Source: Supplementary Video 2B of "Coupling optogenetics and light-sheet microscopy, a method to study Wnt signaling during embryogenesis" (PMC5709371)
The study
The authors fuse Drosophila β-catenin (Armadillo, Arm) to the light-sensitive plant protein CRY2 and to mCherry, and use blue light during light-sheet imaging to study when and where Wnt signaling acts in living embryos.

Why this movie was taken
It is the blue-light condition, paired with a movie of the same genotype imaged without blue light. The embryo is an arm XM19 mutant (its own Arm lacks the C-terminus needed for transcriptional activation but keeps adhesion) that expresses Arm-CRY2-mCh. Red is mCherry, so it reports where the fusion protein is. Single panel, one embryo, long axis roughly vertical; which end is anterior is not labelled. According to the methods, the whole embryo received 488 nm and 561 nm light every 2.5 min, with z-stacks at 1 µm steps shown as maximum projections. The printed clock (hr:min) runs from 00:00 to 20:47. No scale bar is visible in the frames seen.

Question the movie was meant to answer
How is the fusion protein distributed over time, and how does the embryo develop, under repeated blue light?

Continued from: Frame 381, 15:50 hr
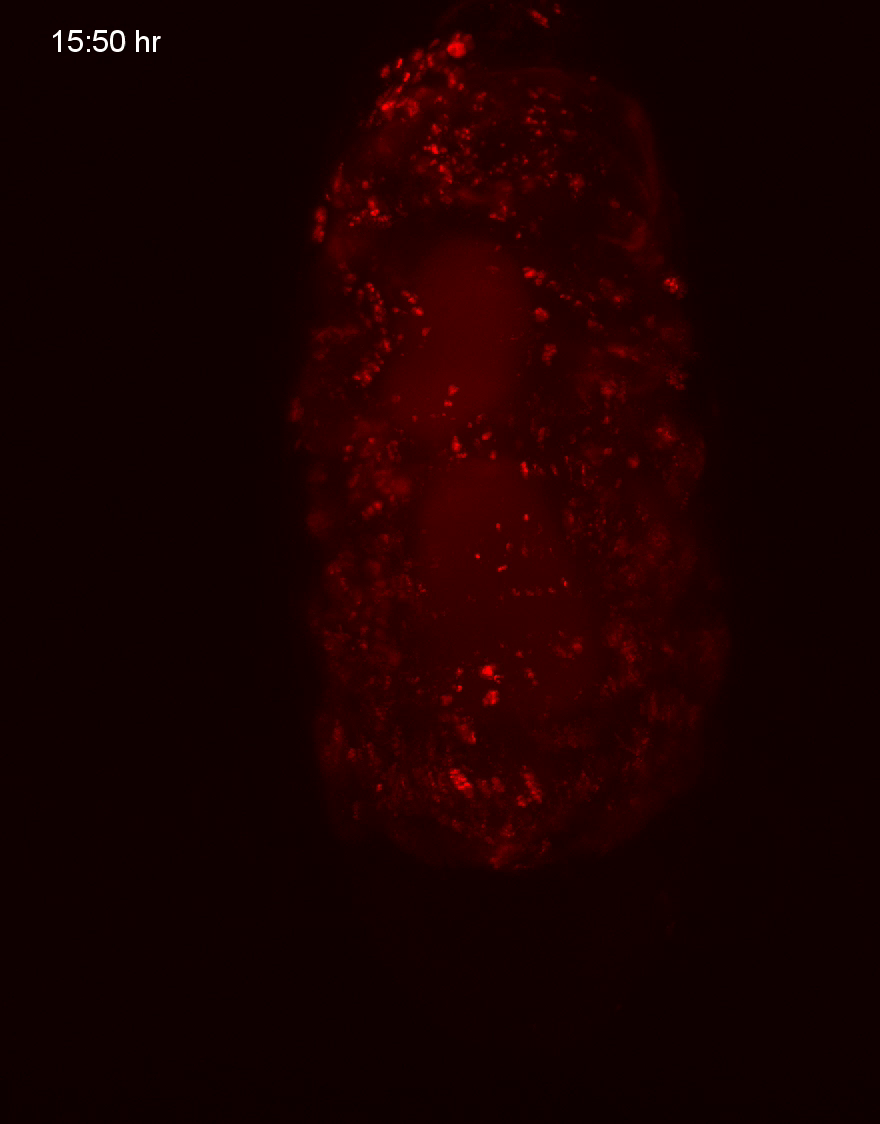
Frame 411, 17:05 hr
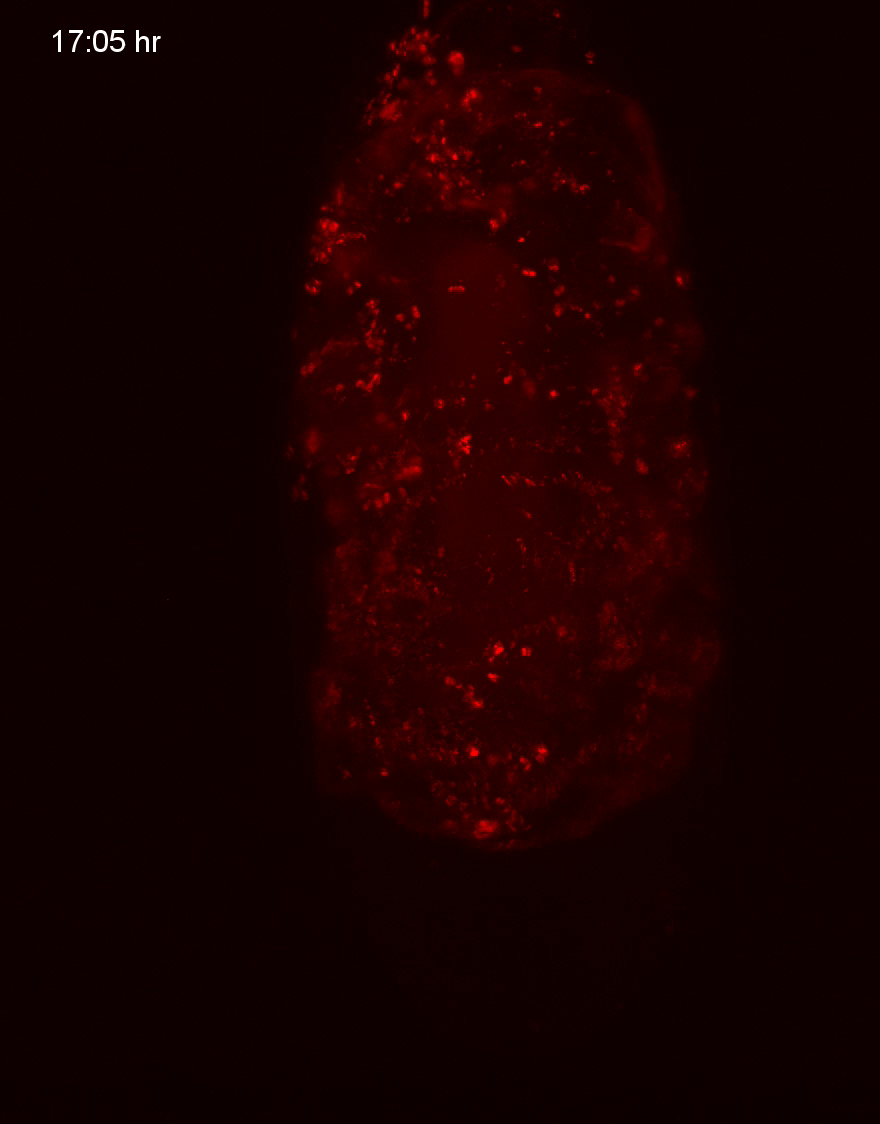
The midgut chambers are losing their outlines, while the body's shortening has almost stopped. The posterior chamber goes first: its glow blurs through 16:15 to 16:40 and merges with the surrounding haze by 16:52. The anterior one draws in to a small round body, then dims sharply by 17:05. Because puncta of Arm-CRY2-mCherry in nearby tissue stay bright, general bleaching is unlikely. The chambers are probably moving deeper or being covered by other tissue, which fits the fine puncta now lying over the posterior one; yolk use or mixing could also weaken the glow. No new constriction is resolved, but with the outlines fading, I can no longer judge whether the gut remains stalled.

Short parallel rows of fusion puncta still come and go near the posterior pole, so twitching probably continues without shortening the body much further. Rounded fusion-bearing bodies remain loose beyond the front margin, so head involution has not recovered.

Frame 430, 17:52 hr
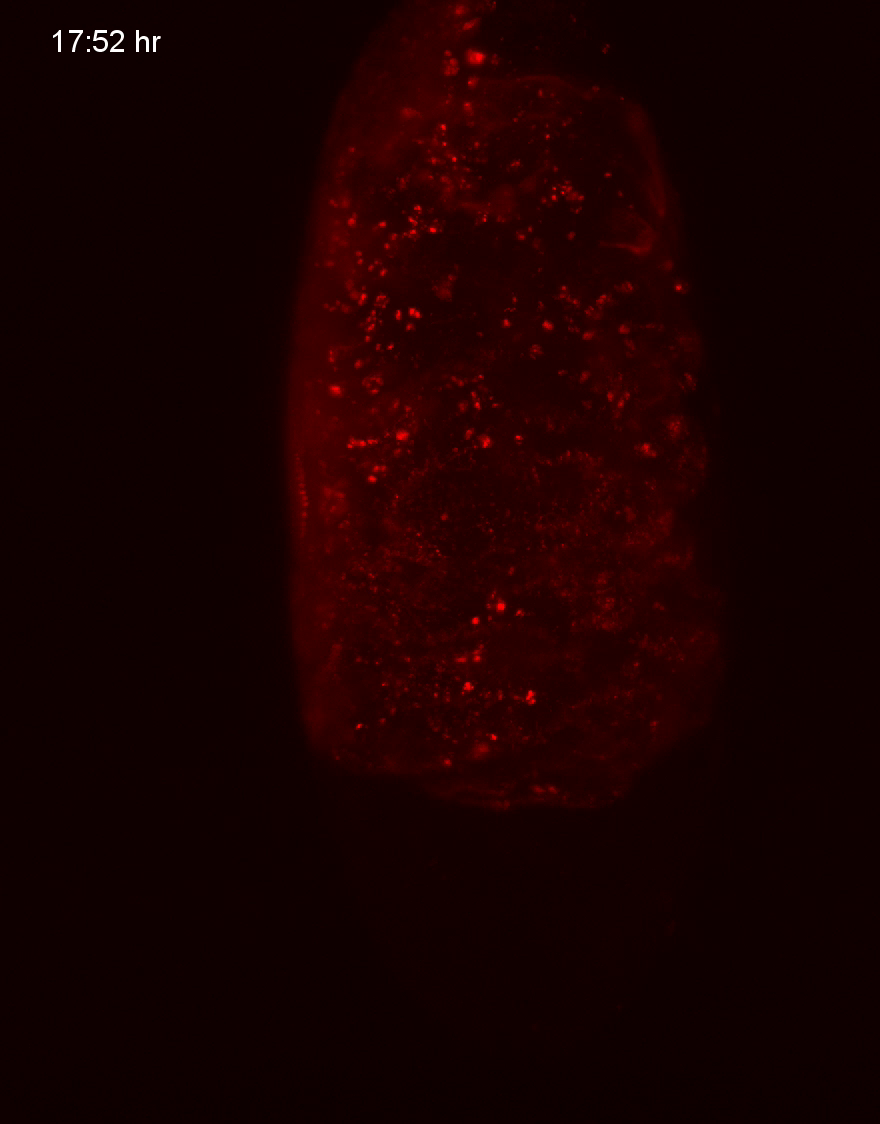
The embryo churns its gut contents back and forth, then probably spills yolk or other gut material out of its body in a single burst. Between 17:22 and 17:50 the glow fills the posterior trunk about four times, near 17:22, 17:31, 17:41 and 17:50, and in between it returns forward. That means the two midgut chambers share a lumen and yolk is probably being squeezed along it, so I was premature in saying the chambers were fading for good. Gut or body-wall muscle could drive this; imaging every 2.5 minutes may miss faster cycles.

At 17:50 the posterior trunk is at its fullest; one frame later, at 17:52, both central glows are gone and a smooth haze runs along one flank from ahead of the trunk to near the posterior pole, doubling the signal there. The membrane-like even edge is probably set by the vitelline membrane. Tissue carrying Arm-CRY2-mCherry clusters shifts inward from that flank, and the posterior end pulls forward and flattens. Contraction against a weak or unclosed body wall could cause this. Dorsal closure fails in some *arm* mutants in other work, but no opening is visible here. Tissue bulging or rolling into view remains possible, and a link to Wnt inhibition is unproven.

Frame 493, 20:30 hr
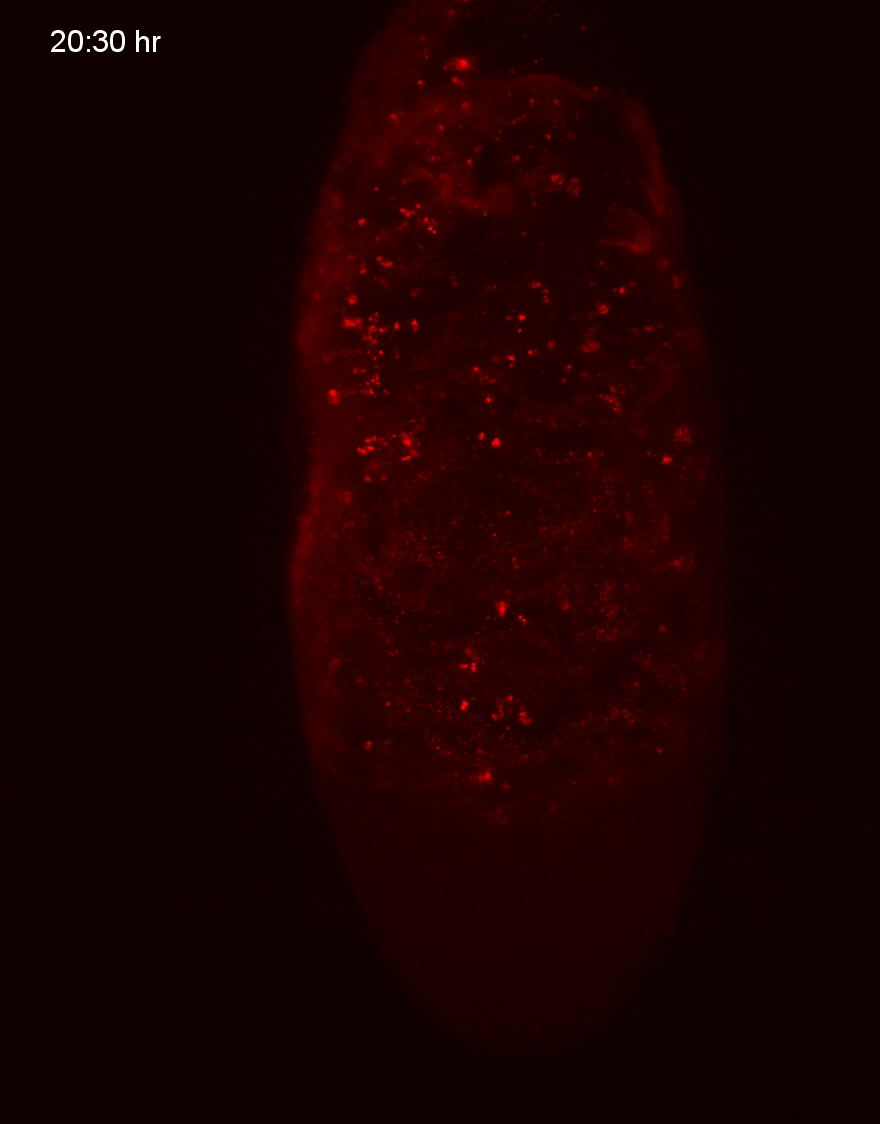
The embryo has leaked soluble material into the fluid around its body, which strengthens the spill reading from 17:52. The perivitelline space behind the shortened trunk, only faintly above background before, brightens first next to the trunk by 18:05 and then toward the pole. It is about two-thirds of the way to its final level by 18:22 beside the trunk, later near the pole, and levels off after about 19:00 to 19:30. Over the same time the haze along the flank loses about half its signal. This spreading and evening out fit a fluid mixing through the space rather than tissue moving in, but yolk autofluorescence and fusion protein from lysed cells look the same here, and the leak site is unseen.

The flank haze also becomes lumpy and partly draws back, so some of it was probably bulging tissue. The gut glows do not return, as expected if the yolk escaped.

Twitching dies down within about a quarter of an hour of the spill, and the trunk hardly moves afterward. Arm-CRY2-mCherry clusters keep their neighbours for over two hours with only small shifts and some dimming, so any remaining twitching is weak. The embryo is probably failing or dead; persisting clusters do not prove otherwise, since mCherry is stable. Head involution never recovers. A companion embryo carrying Arm-EGFP developed normally under its own imaging light, but its dose may have been lower, so phototoxicity remains an alternative to Wnt inhibition.

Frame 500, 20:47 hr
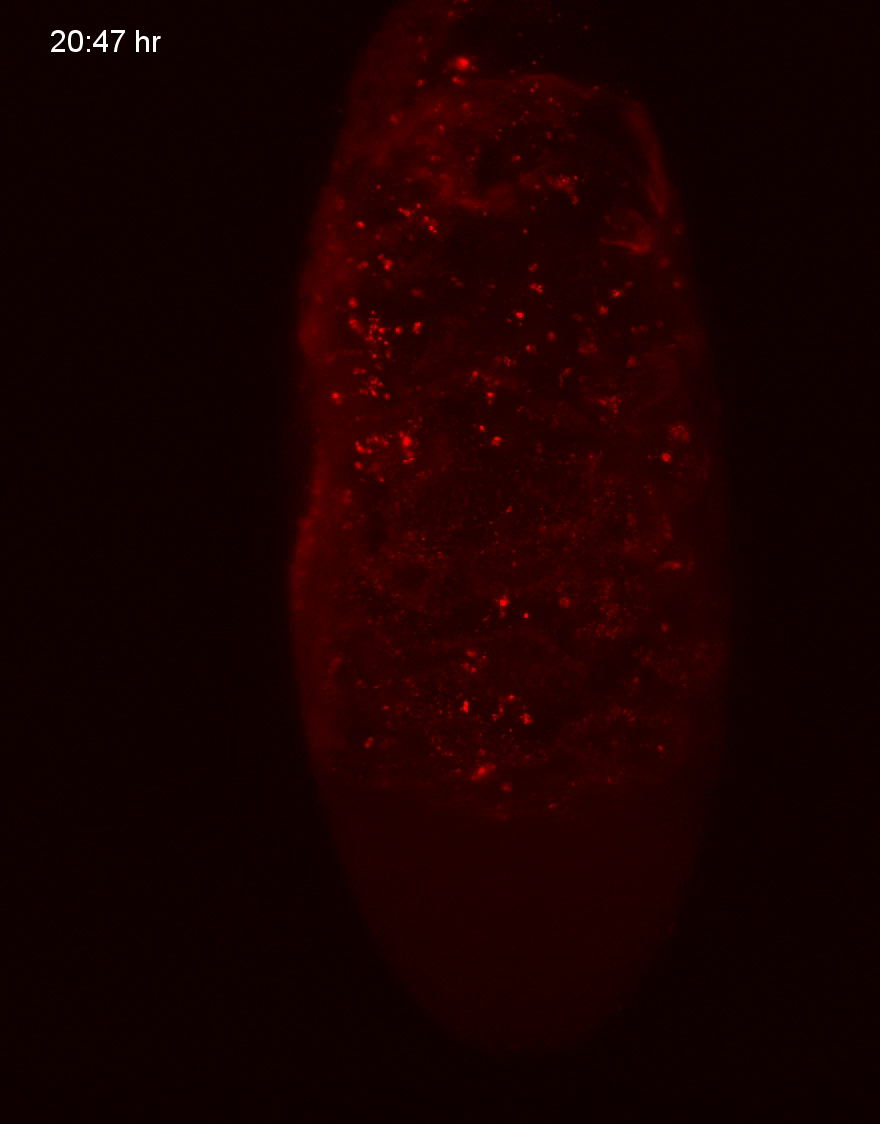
The embryo ends the movie arrested: it neither reshapes nor recovers over these last 17 minutes. The shortened trunk keeps its posterior edge, the fluid behind it stays filled, and the head tissue does not move inward. Most Arm-CRY2-mCherry clusters keep their neighbours. A few in the anterior trunk shift slightly or look briefly smeared, as at 20:32, before returning to compact spots. Weak residual contraction could cause that, so I cannot call the embryo dead, but small movements of the fluid or mount would look similar.

Overall, the fusion went from puncta to beaded cell borders and then back to scattered clusters, while early morphogenesis gave way to failed head involution and probable leakage. That sequence fits adhesion sufficient for early development followed by later loss of Wnt-dependent patterning. The companion embryos narrow the alternatives. One of the same genotype without blue light kept a smooth fusion signal for its first hours and developed normally, which argues against incomplete rescue by the fusion. An Arm-EGFP embryo also developed normally, which weakens a general phototoxic effect, although it was imaged every 5 minutes rather than 2.5. With one embryo each and no Wnt target reported, inhibition of signaling remains the best-supported reading, not a demonstrated one.

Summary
Β-catenin (Arm) links cadherin to actin and, when Wingless stabilises it, activates genes in the nucleus. This embryo's own Arm retains adhesion, so transcriptional output should depend largely on Arm-CRY2-mCherry, which blue light should cluster. Fusion puncta appeared by 01:00 and multiplied. From about 02:00 to 04:30 many were arranged in beaded chains along probable cell borders, including a midline seam. Meanwhile the head folded, paired probable salivary placodes constricted (02:57 to 03:30) and began sinking (by 04:12), and the trunk slid forward in probable germband retraction. After a transient twist of the trunk, the seam and nets broke into scattered spots (05:25 to 06:45). The head cap shrank, then loosened into rounded bodies from about 07:35, suggesting failed involution. Two probable midgut chambers were outlined by about 11:15 but did not subdivide visibly. Twitching began near 12:15, and the body shortened, fastest after 13:37. Gut glow moved back and forth from 17:22, then vanished in one interval at 17:52; fluid behind the trunk brightened until about 19:00 to 19:30, and the embryo was nearly still to 20:47.

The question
Largely, with its companion movies. The movie clearly shows the visible distribution: near background at 00:00, puncta by 01:30, beaded chains and dense placodes at 03:30, scattered spots at 06:45, larger fusion-bearing bodies by 15:50, and fewer, sparser clusters at 20:47. In the companion of the same genotype without blue light, fusion in the first five hours is about five times smoother, so the early puncta depend on light. In another companion, border nets also appear and fade with light, so the chains here are probably light-induced clusters at junctions. The unlit embryo gains bright puncta late too, so late bodies cannot be read as oligomers. Nuclear and cytoplasmic pools are not resolved. Development is clear in outline: early morphogenesis proceeds, then the head becomes disorganised (09:22), the trunk shortens (15:50) and the embryo ends abnormal and nearly still, whereas the unlit and Arm-EGFP embryos develop normally. Blockade of Wnt signaling fits, but no target gene or cuticle pattern is shown, and there is one embryo per condition.

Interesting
First, probable salivary placodes still constrict and sink. Adhesion and actomyosin may work there despite clustered fusion. I am moderately sure of their identity, less sure of the mechanism. Image a gland marker (CrebA or Fkh) and myosin with and without blue light.

Second, beaded borders are lost by 06:45, before the head loosens at about 07:35, while total signal barely changes, so bleaching is unlikely. The Arm-EGFP embryo also loses its midline line, so normal remodelling is now likelier than failing junctions. I am confident of the order, unsure of cause. Image E-cadherin with a far-red tag, follow cell death with a caspase reporter, and delay blue light until after retraction.

Third, twitching, shortening and repeated sloshing of gut contents precede their sudden loss and the filling of the perivitelline space, after which twitching dies down. Contraction may force contents through a weak or unclosed body wall. I am fairly sure fluid filled the space, but its source and exit are unseen. Label yolk, gut and epidermis separately, view dorsally, and block muscle contraction.

